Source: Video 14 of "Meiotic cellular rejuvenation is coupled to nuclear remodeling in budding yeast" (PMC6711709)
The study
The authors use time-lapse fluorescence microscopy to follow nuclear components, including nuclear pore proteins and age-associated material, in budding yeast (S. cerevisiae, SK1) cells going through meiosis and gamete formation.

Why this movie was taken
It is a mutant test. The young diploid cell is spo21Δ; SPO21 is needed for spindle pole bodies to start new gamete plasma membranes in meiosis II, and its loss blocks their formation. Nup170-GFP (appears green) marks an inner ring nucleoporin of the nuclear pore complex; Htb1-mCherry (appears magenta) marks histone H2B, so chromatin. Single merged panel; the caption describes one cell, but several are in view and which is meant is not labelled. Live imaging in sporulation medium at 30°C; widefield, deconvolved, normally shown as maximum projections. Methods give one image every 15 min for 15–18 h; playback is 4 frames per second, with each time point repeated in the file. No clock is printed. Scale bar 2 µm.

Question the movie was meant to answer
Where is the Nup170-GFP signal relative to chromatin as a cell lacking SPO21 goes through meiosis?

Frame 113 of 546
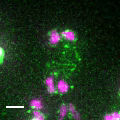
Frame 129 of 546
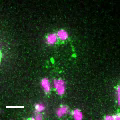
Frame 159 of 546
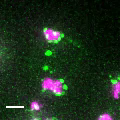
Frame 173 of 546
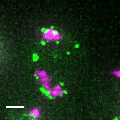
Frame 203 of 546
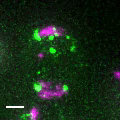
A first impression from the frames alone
Cell-wide, one-step switch of Nup170 from fine puncta and strands to large round bodies, as paired nuclei merge. Seen: at 155 Nup170-GFP forms small puncta at the nuclei and thin kinked strands between them. One step later (159) it forms round, bright blobs at both distant pairs and in the chromatin-free middle together. The upper pair has become one chromatin mass by 155 and the lower pair by 159. Inference: a switch at separated sites within about 15 min suggests a cell-wide trigger, such as a cell-cycle exit signal, ion or pH change, or general membrane vesiculation, rather than local sorting. It comes about 1.5-2 h after four lobes appear and long before the collapse near 405, so it may be a distinct step in the spo21 mutant cell.

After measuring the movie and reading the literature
Late, abrupt nuclear-pore clumping in one mutant cell
In the one fully visible yeast cell of a strain that cannot build gamete membranes, a nuclear-pore protein that had stayed spread around the four meiotic nuclei for about two hours gathered into large, long-lived clumps in three parts of the cell between two images taken 15 minutes apart.

What could not be tested comes first. The movie offers one fully visible spo21Δ cell (1 of 1 shows the event), 15 min sampling, and no marker for membrane, vacuole or a second nucleoporin. One partly visible neighbour, at the time expected for a fixed delay, shows only a slow rise and fall of bright signal and no step; another brightens one image earlier than our cell but leaves view. Recurrence and cause are therefore open.

Yeast making gametes normally sweep core nuclear pore proteins away from the four new nuclei. Without SPO21 no gamete membrane forms and, as the source paper reports, pores stay around chromatin in anaphase II. What is seen here comes later. For about two hours Nup170-GFP stays as fine puncta at the chromatin lobes and thin strands between them. Between +120 and +135 min it becomes large bright bodies at both distant pairs and in the gap. Pixels holding half the signal fall from 244 to 165, the largest fall after anaphase II at three thresholds, with other steps scattering by only 0.06 in log units. Very bright pixels rise about three- to five-fold in each of three regions. Histone sharpness and background are flat, and the bodies last about eight hours.

Some measurements pull the other way. A lone body in the gap and a passing bright patch precede the step; coarsening continues after it; total GFP had risen about a quarter shortly before; the two chromatin pairs merge in different images. This is one large step in a longer process.

In wild-type Video 4 the same measure drops most sharply at meiosis II itself (-0.46; 289 to 155 over two steps), when pores gather in one mass; the mass later stretches and beads slowly. The mutant cell reaches similar compactness late, in scattered bodies often touching chromatin.

The reader's cell-wide trigger is only partly supported. Strands still join the lobes just before the switch, so one connected envelope condensing would look just as synchronous. I favour late pore or envelope condensation (about 0.5, inferred); a stressed cell (0.25) or diffusible trigger (0.2) is not excluded.

The paper does not describe the event. Figure 8A shows this cell but ends at +90 min; its source data, text and the other spo21Δ figures stop earlier or score something else. The nearest study, PMC7529410, scored spo21Δ at 30 min into meiosis II and reports no evidence of aggregation. What is left as new is a single-cell, late compaction of Nup170, not found in the open literature searched. Following many spo21Δ cells past +90 min would decide it.

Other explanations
1. Cell-wide biochemical trigger (exit signal, pH, ion) on separate membranes: about 0.2. For: three regions in one interval. Against: 15 min is long enough for spread or local coalescence; the sites may be connected. Not excluded.

2. Sick or light-stressed cell, nucleoporin aggregation: about 0.25. For: seen in one cell; all signal collapses at about 405; chromatin later forms odd crescents; lower-left neighbour lacks the step. Against: collapse is about 8 h later, and may be vacuolar lysis (inference, no marker here). Not excluded.

3. Focus, deconvolution or display artefact: below 0.05. Red sharpness and background flat, result robust to box, threshold and capping, blobs persist.

4. Autophagic uptake: below 0.1. ER autophagy is normal in spo21Δ, but GFP persists for hours and lies at chromatin edges; no vacuole marker.

5. Delayed version of wild-type gathering: overlaps the best explanation. Against identity: many scattered bodies, often touching chromatin, instead of one mass between nuclei.

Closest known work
Nearest: PMC7529410 (opened; Results and part of Discussion read, figures not seen). Same mutant, another nucleoporin (Pom34-GFP), distribution scored 30 min into meiosis II; says nucleoporins spread around the periphery "without any evidence of aggregation". Same: sequestration fails. Left as new: a late compaction at +135 min, in one cell, of Nup170.

PMC6711709 (source, opened): same cell to +90 min, dispersed; later clumping not described.

PMC8562846 (opened by keyword): ER autophagy normal in spo21Δ; no nucleoporin clumping in the passages returned.

PMC9754704 (opened by keyword): pore basket remodelling in meiosis; no spo21 passage returned.

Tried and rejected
Focus, deconvolution or display change: rejected. Repeated or spliced frames: time points evenly spaced. Chance fluctuation of the measure: step is -0.39 against SD 0.06 of other steps. Positive control: the same measure finds the visible wild-type gathering as its largest fall, -0.46 at frame 98. Fixed delay in neighbours: lower-left cell gave no step; not supported. Strict synchrony with chromatin merging: not upheld. Claim that total GFP never changed: dropped, it rose before the step.

